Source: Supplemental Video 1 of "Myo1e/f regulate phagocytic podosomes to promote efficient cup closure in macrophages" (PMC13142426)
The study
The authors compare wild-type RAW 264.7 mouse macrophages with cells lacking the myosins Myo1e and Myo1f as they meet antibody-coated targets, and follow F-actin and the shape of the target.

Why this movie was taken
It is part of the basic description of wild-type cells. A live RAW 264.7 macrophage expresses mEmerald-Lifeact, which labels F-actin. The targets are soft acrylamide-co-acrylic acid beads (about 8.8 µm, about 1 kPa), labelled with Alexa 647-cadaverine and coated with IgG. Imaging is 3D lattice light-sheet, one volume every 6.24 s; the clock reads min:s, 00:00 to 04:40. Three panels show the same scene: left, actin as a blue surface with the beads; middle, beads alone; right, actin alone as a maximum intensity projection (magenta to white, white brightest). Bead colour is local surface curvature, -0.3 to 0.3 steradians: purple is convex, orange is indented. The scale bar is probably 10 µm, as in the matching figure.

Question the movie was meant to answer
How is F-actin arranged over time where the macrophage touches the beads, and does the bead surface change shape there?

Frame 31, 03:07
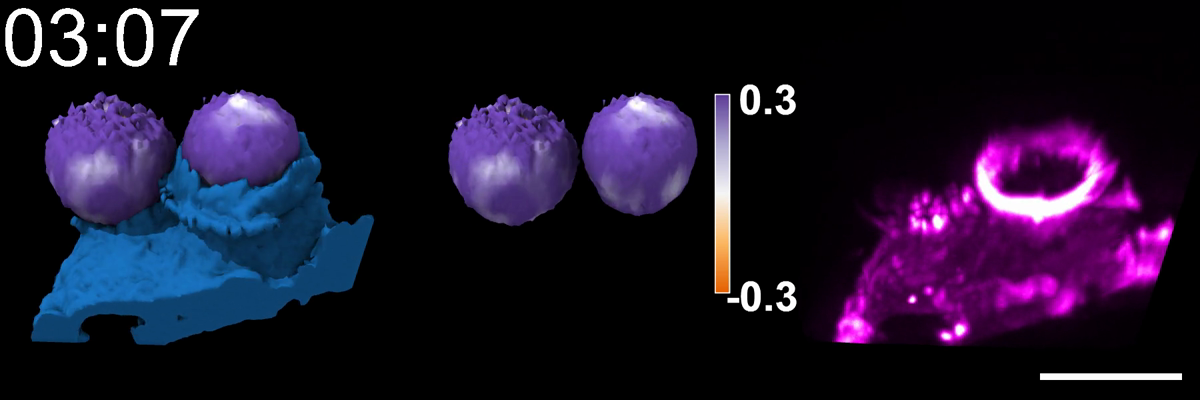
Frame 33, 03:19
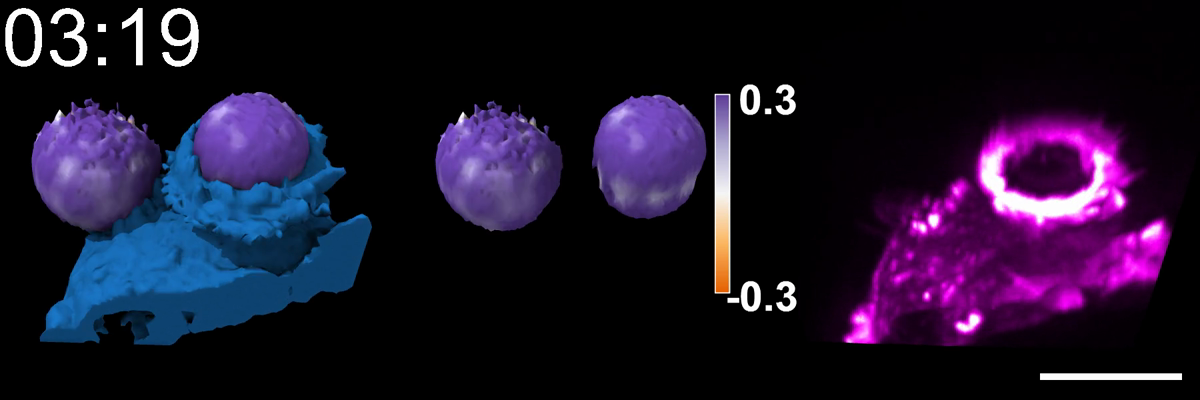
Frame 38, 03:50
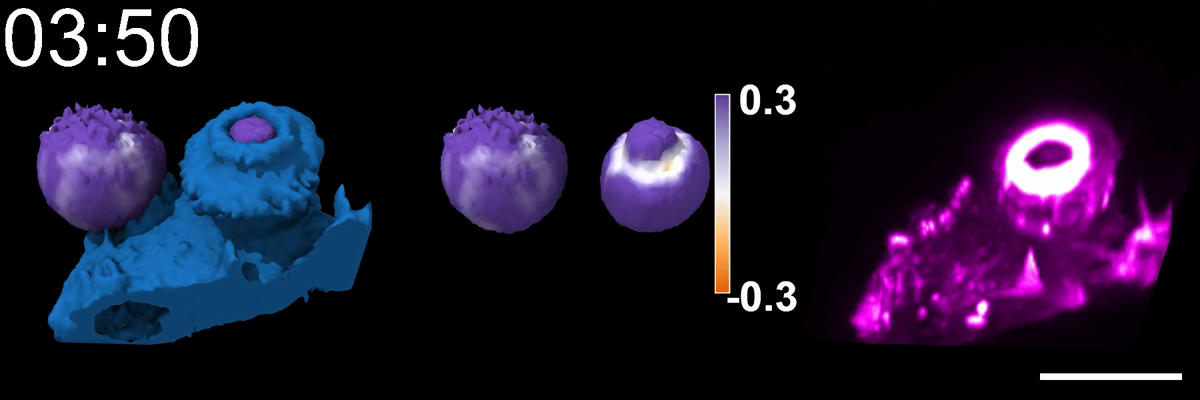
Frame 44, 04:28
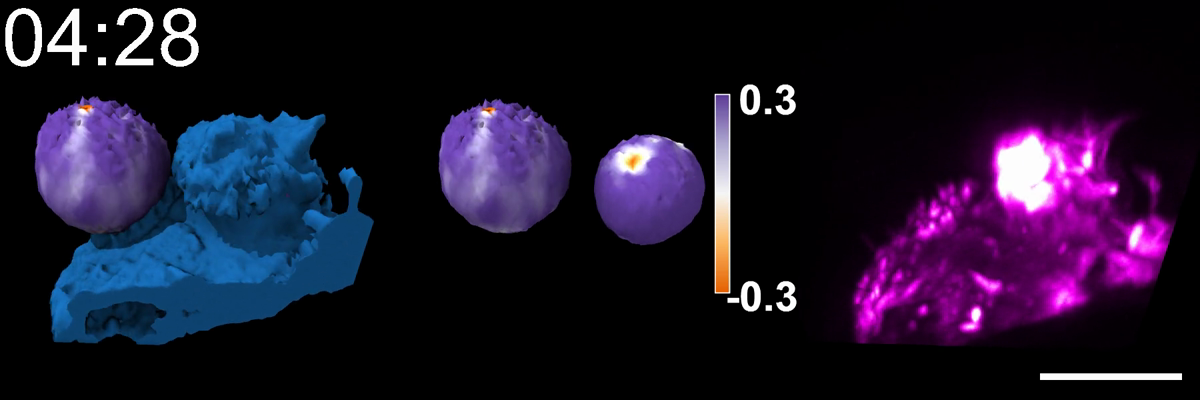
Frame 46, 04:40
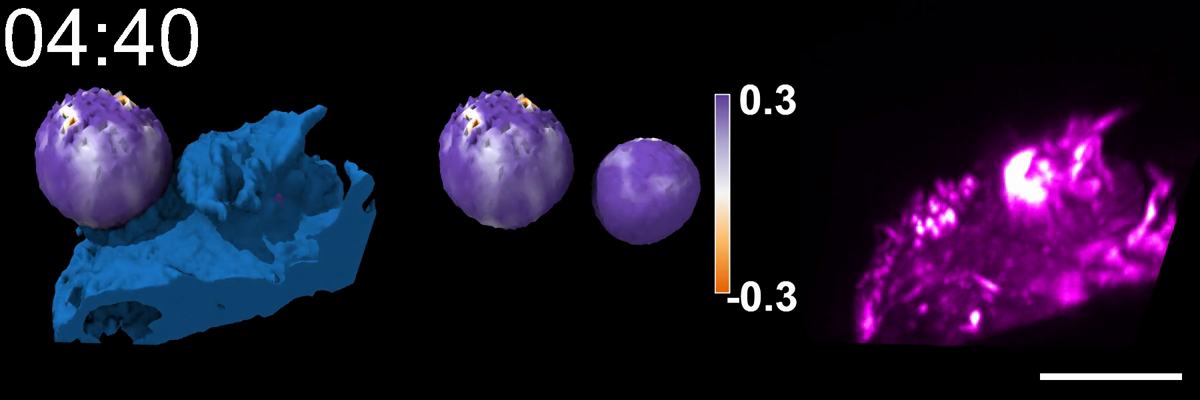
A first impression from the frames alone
A pit persists under the actin plug after the opening fills, then recovers as the plug is lost from one side. Seen: the ring of concave spots becomes one pit beneath the filled plug, largest around 04:15. The pit then shrinks as the plug becomes lobed, and it is gone by 04:40, when the plug is a crescent. Inference: the plug may keep pushing inward after closure rather than being passive debris, perhaps to drive membrane fission or push the phagosome inward, and its dismantling has a polarity starting at the outer flank. The visible opening filling with actin is not proof of sealing, and bead rotation could hide part of the pit.

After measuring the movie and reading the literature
Actin cap sits in bead dent after closure
In both wild-type swallowing events filmed, a bright actin patch sits over a dent in the soft bead just after the opening fills and the dent then springs back within about half a minute, which the source paper already shows and describes.

When a macrophage finishes swallowing a soft bead, its actin ring closes into a bright plug. Does the plug still dent the bead, and does the dent go when the plug goes?

The dent and its recovery are real, in 2 of 2 clean wild-type engulfments. In this movie a trough around a shrinking knob (frames 38-40) becomes one pit by frame 42, just after the hole in the ring fills at 41. Strongly concave area peaks at 1065 px in frame 42 and reaches 0 by 46. The neighbouring bead, measured identically, never shows a concave-or-flat patch above 371 px, against 2568 px here. The pit core lies 82-100% beneath saturated actin in frames 39-45, and it does not rotate out of view. The second wild-type event forms a pit under a filled plug and loses both by frame 75. The knockout movie never closes, and the fourth movie is too rough to count.

The cause is untested. No force, sealing marker or plug-stage perturbation is available, and the plug is clipped to white. The timing is mixed. For pushing, the strongly concave core keeps growing after the opening fills in both events, and in media-3 it peaks as the plug re-brightens. Against it, total indented area peaks earlier: before the opening fills here, and during a temporary low in actin in media-3. Here too, most strong concavity is lost while saturated plug area is flat, and the pit is gone with about 1000 px of saturated actin left. The likeliest account is a dent started by the ring and prolonged by the cap, then released. Fission is speculation. Loss from the outer flank is clear in 1 of 2 events only.

The source paper already reports the phenomenon. Its text describes a cap that forms after enclosure and produces marked deformations, probably pushing the phagosome inward. Figure 3C and F show this same bead with an arrow on the pit at 04:09 and a smaller pit at 04:34. Supplemental Figure 2 shows the second event, with a legend saying that the actin spot continues to indent the particle until phagocytosis is complete. Figure 5 and Supplemental Figure 3 add nothing on this point. The nearest independent paper opened, PMC8585483, reports shape recovery and bead shrinkage after uptake.

What remains is slight: the side of plug loss, and a dip in actin between ring and cap, each in one event.

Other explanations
1. Ring residue: the pit is what the contracting ring leaves, and the soft bead takes seconds to relax. About 30% as the sole cause; likely as a contributor. For: annulus turns continuously into pit; total area peaks early in both WT events. Against: the orange core still rises after the opening fills in both (954 to 1065 px; 0 to 359 px).
2. Rotation out of view: about 3%. Pit well inside the disc one frame before it vanishes. The unmarked bead does not allow rotation to be measured.
3. Rendering or optical artefact (10-vertex smoothing, isosurface threshold, bright-actin bleed-through): about 7%. For: spurious specks occur on the left bead's top. Against: largest left-bead patch is 371 px against 2568 px, and the pit repeats in media-3. Raw volumes are not available.
4. Whole-bead compression: does not make a local pit. The right bead's projected area falls 10497 to 9003 px over frames 40-46 while the left bead's rises, so perspective may contribute; shrinkage after uptake is published (PMC8585483).
5. Directed disassembly from the outer flank: about 10%. Clear in 1 of 2 WT events; in media-3 the ring-to-plug change loses the right side, then the spot shrinks more from the left.

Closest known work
PMC13142426 (opened; the source): same bead, pit, cap, disappearance and proposed inward push. Left over: a frame-by-frame time course and the side of plug loss.
PMC8585483 (opened, passages; 'Phagocytic teeth and myosin-II jaw', 2021): nearest independent paper. Same: RAW cells, mEmerald-Lifeact, IgG-coated DAAM beads, lattice light-sheet; indentations travelling along the bead until closure, return to a more spherical shape after uptake, brief F-actin accumulation on the new phagosome, bead shrinkage. Differs: no closure-site pit under a cap in the passages read.
Complement-receptor actin burst after closure (source's reference 21): known only through the source's sentence; not found by search, not opened.
PMC6946705 (not opened; search abstract): bead traction-force method. PMC10399989 (not opened; search abstract): Nir2/Nir3 sustain actin contractility and phagosome sealing.

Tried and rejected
Rotation out of view: rejected by pit position. Panel mismatch: rejected by registration. Surface-rendering noise: rejected as sole cause by the left-bead comparison and media-3. Repeated frames: none in 38-46. General polarity of plug loss: not supported (1 of 2). media-4 as a repeat: bead surface too rough. Pit depth against plug actin in the main movie: not measurable, clipped. In media-3, where clipping is lighter, the test gave a mixed result.

